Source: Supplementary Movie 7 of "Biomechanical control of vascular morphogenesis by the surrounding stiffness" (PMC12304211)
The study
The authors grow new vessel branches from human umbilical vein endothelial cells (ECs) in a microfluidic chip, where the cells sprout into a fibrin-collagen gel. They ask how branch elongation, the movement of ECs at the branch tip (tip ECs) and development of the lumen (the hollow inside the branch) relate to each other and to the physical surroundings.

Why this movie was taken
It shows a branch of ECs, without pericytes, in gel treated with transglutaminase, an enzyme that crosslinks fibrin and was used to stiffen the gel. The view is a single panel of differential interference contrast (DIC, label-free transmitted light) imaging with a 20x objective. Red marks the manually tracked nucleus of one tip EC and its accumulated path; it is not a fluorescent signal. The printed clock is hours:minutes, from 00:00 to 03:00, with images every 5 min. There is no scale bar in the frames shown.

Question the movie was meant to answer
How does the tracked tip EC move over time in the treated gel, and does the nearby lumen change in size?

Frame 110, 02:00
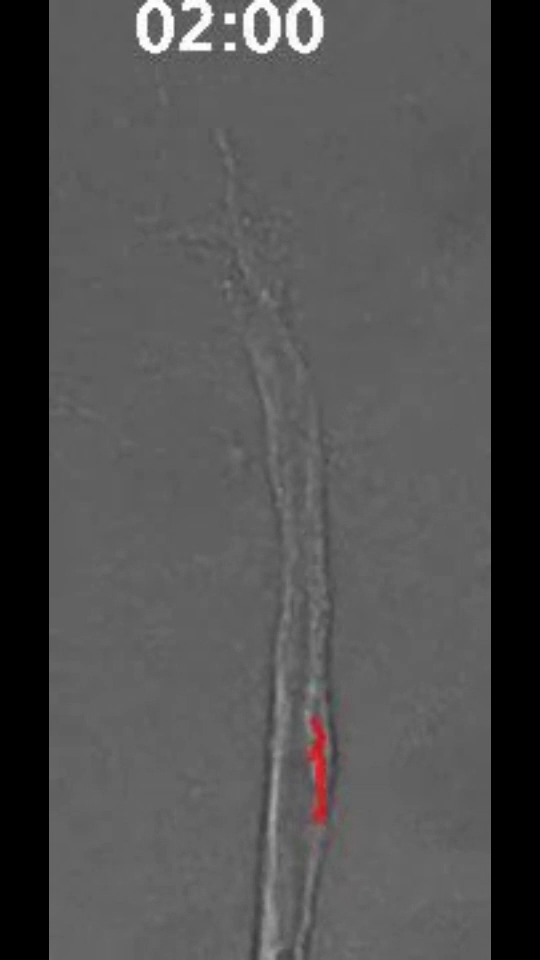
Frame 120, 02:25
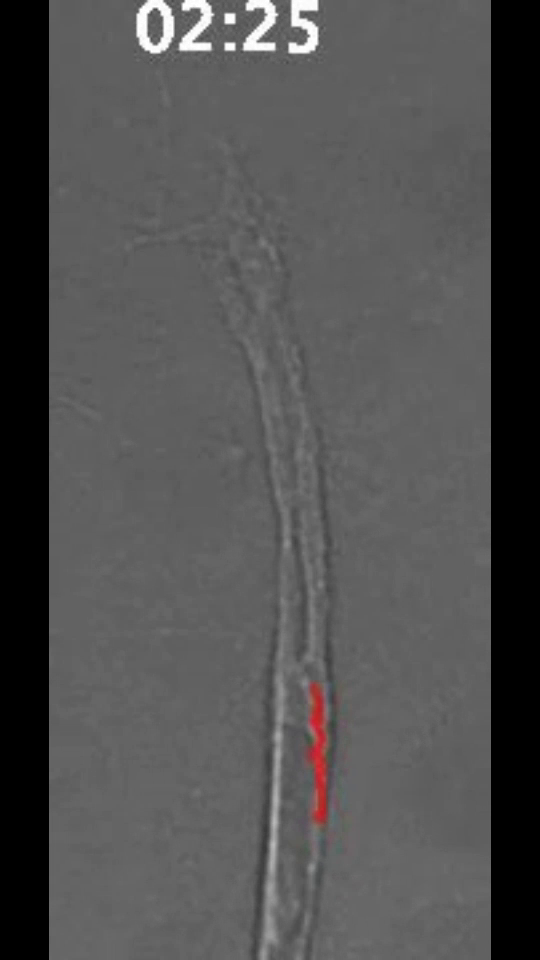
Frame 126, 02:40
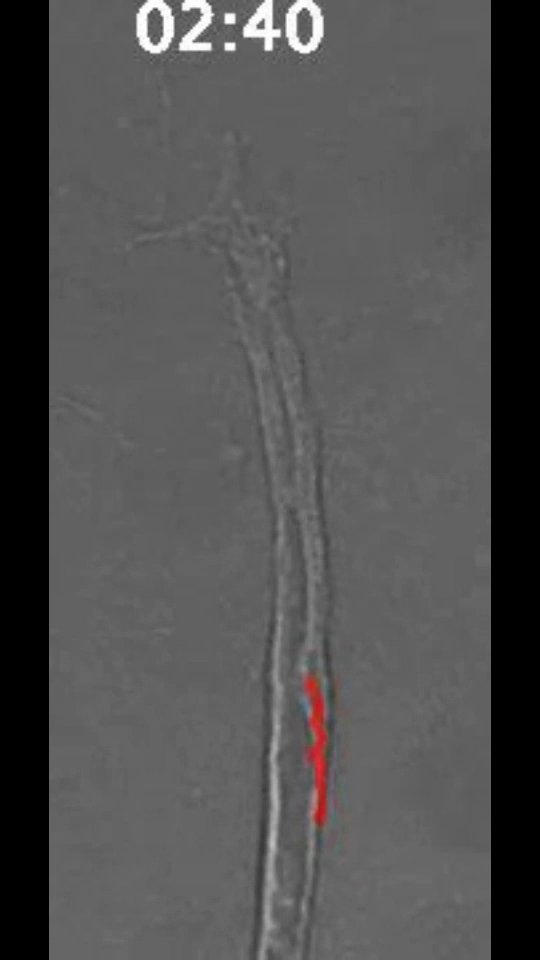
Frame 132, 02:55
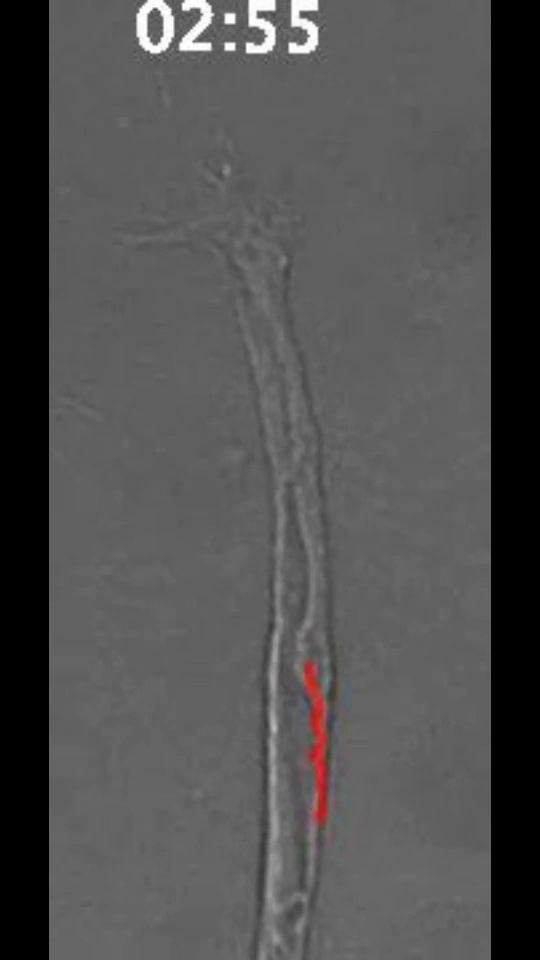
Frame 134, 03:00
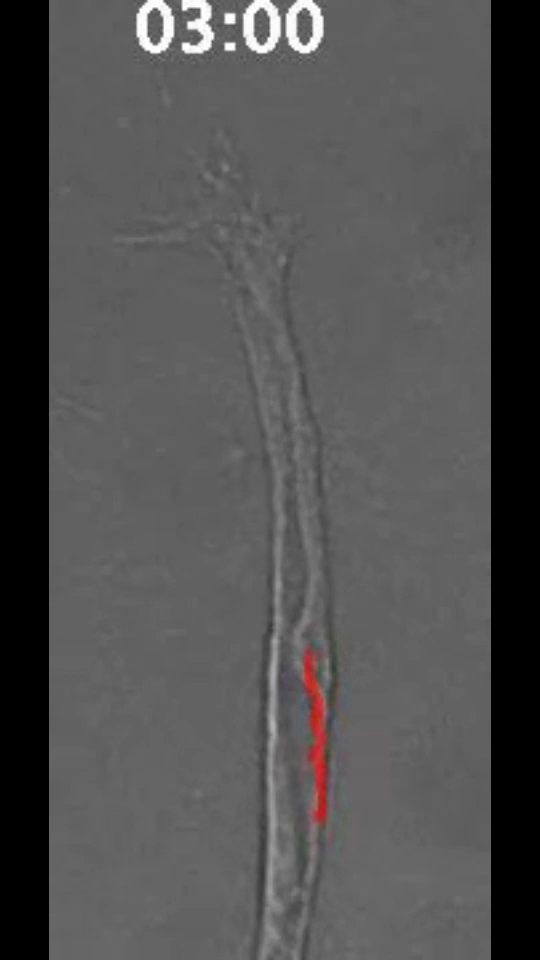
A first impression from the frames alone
The new distal branch looks continuous with the tracked cell's thick wall, while the lumen ends blindly beside it. Seen: from about 02:15 three lengthwise lines, not two, run ahead of the nucleus: the opposite wall, an inner line leaving the cell's shoulder, and the outer edge on the cell's side. The inner line slants across and meets the opposite wall at the pinch, so the lumen tapers to a point there. The band between inner line and outer edge runs on past the pinch into the distal two-walled body, where an inner line can still be followed in several frames. Inference: the distal body may be the long front of the tracked cell itself (solid, or with its own internal space) and not an extension of the existing lumen. This would explain why a cell whose nucleus is so far back was called the tip EC, and it would let the branch lengthen before its lumen arrives. Two overlapping cells, a twisted tube or two parallel lumens could look the same in DIC.

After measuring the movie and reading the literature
Vessel hollow tapers shut behind the new tip
In one growing vessel branch the hollow narrows to a point behind the new end and a fine line often continues from it between two strips, but label-free imaging cannot show whether those strips are two cells or one.

What cannot be tested comes first: this is one branch in label-free DIC, with no membrane, junction or apical marker and no depth. Whether the new end is one cell or two is not decided by the movie.

A vessel branch can lengthen before its hollow centre reaches the end. The first reader saw three lengthwise lines ahead of the tracked nucleus and proposed that the new end is that cell's own front, with the lumen ending blindly beside it.

The three lines are real. The inner bright line closes at the pinch in 9 of 10 late images, as the reader said, and the outer edge on the cell's side runs past it in 10 of 10. Two points need correction. The lines are present from the first image, fade at about 01:45-02:10 and return, so 02:15 is not an onset. And the dark line beside the inner wall can be followed on into the new end in 6 of 10 late images, against 0 of 50 starts placed off the lumen; it is weak there, and broken in the other 4. The point where the lumen tapers also moves forward, back and forward again.

The opposite wall continues beyond the pinch in 8 of 10 late images. With the ridge distance at y=460 falling from 53 to 27 px on average, this favours two elongated cells lying side by side with a seam that opens from behind. The support is modest: at y=430 the change is small (37 to 30 px) and unsteady, and that the leading early prong belongs to the opposite wall is visible by eye but tracked in only 4 of 21 early images. I put this at 45%, the reader's one-cell account at 25%, and a collapsed continuous lumen or a projection effect at 15% each.

The paper already holds the general picture. It shows tapered lumens, fronts 58-205 um ahead of the nucleus, a TG branch with a lumen ending behind the nucleus and a solid front, and in mouse retina a drawing of a side-wall nucleus, blind lumen and solid end. The distant nucleus needs no new explanation. Fig. 2j plots this movie's lumen only near the nucleus. Cell pairing followed by hollowing is known in zebrafish.

In other movies, 3 of 5 show a tracked side-wall cell behind a multi-strand tip by eye; the seam itself was tested in none. What is left as new is a moving pinch and a faint interior line in one branch.

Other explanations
R1, first reader: the distal body is the tracked cell's own long front (25%). For: inner bright line closes in 9 of 10; outer edge passes in 10 of 10; length allowed; paper's Fig. 8c,d and Supp. Figs 11c, 14 show this geometry. Against: opposite wall also continues in 8 of 10; interior line links to the lumen in 6 of 10.
R2, one continuous but collapsed lumen through the pinch (15%). For: 6 of 10 links, moving point, line through the pinch at 03:00. Against: cap in frames 124-132 and 4 of 10 breaks.
R3, overlap, twist or focus in DIC projection (15%). For: no depth; compressed, upscaled movie. Against: line persists over many images.
R4, drift, splice or display fault (under 2%). Against: drift at most 0.6 px, regular image cadence.

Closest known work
Nearest: PMC12304211 (source; opened, passages and figures). Same: blind tapered lumen, nucleus in a side wall, long solid front, TG gel. Left as new: only the moving pinch and the weak interior line in this one branch.
PMC8380458 (opened, passages): zebrafish cell pairing by junction rearrangement, then cord hollowing between cells. Same kind as my best explanation; differs in organism, markers and flow.
PMC4610218 (opened, passages): cell pairing and cord hollowing versus unicellular tubes; lumen can collapse during cell division. No division noted here.
PMC6594931 (opened, passages): overtaking of ECs in aortic-explant branches; no lumen seam in what I read.
PMC6119192 and PMC11841990: openings only.

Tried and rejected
Outer-edge tracing by dynamic programming jumped between walls and was discarded. My first report took the dark line to continue in the mean image and quoted a 53-px prong gap from one frame; per-image counting showed 6 of 10, and 53 px is the maximum, so both were narrowed. The claim that the leading prong joined the opposite wall rests on the eye; tracking supports it in 4 of 21 images. Other movies were judged by eye only.

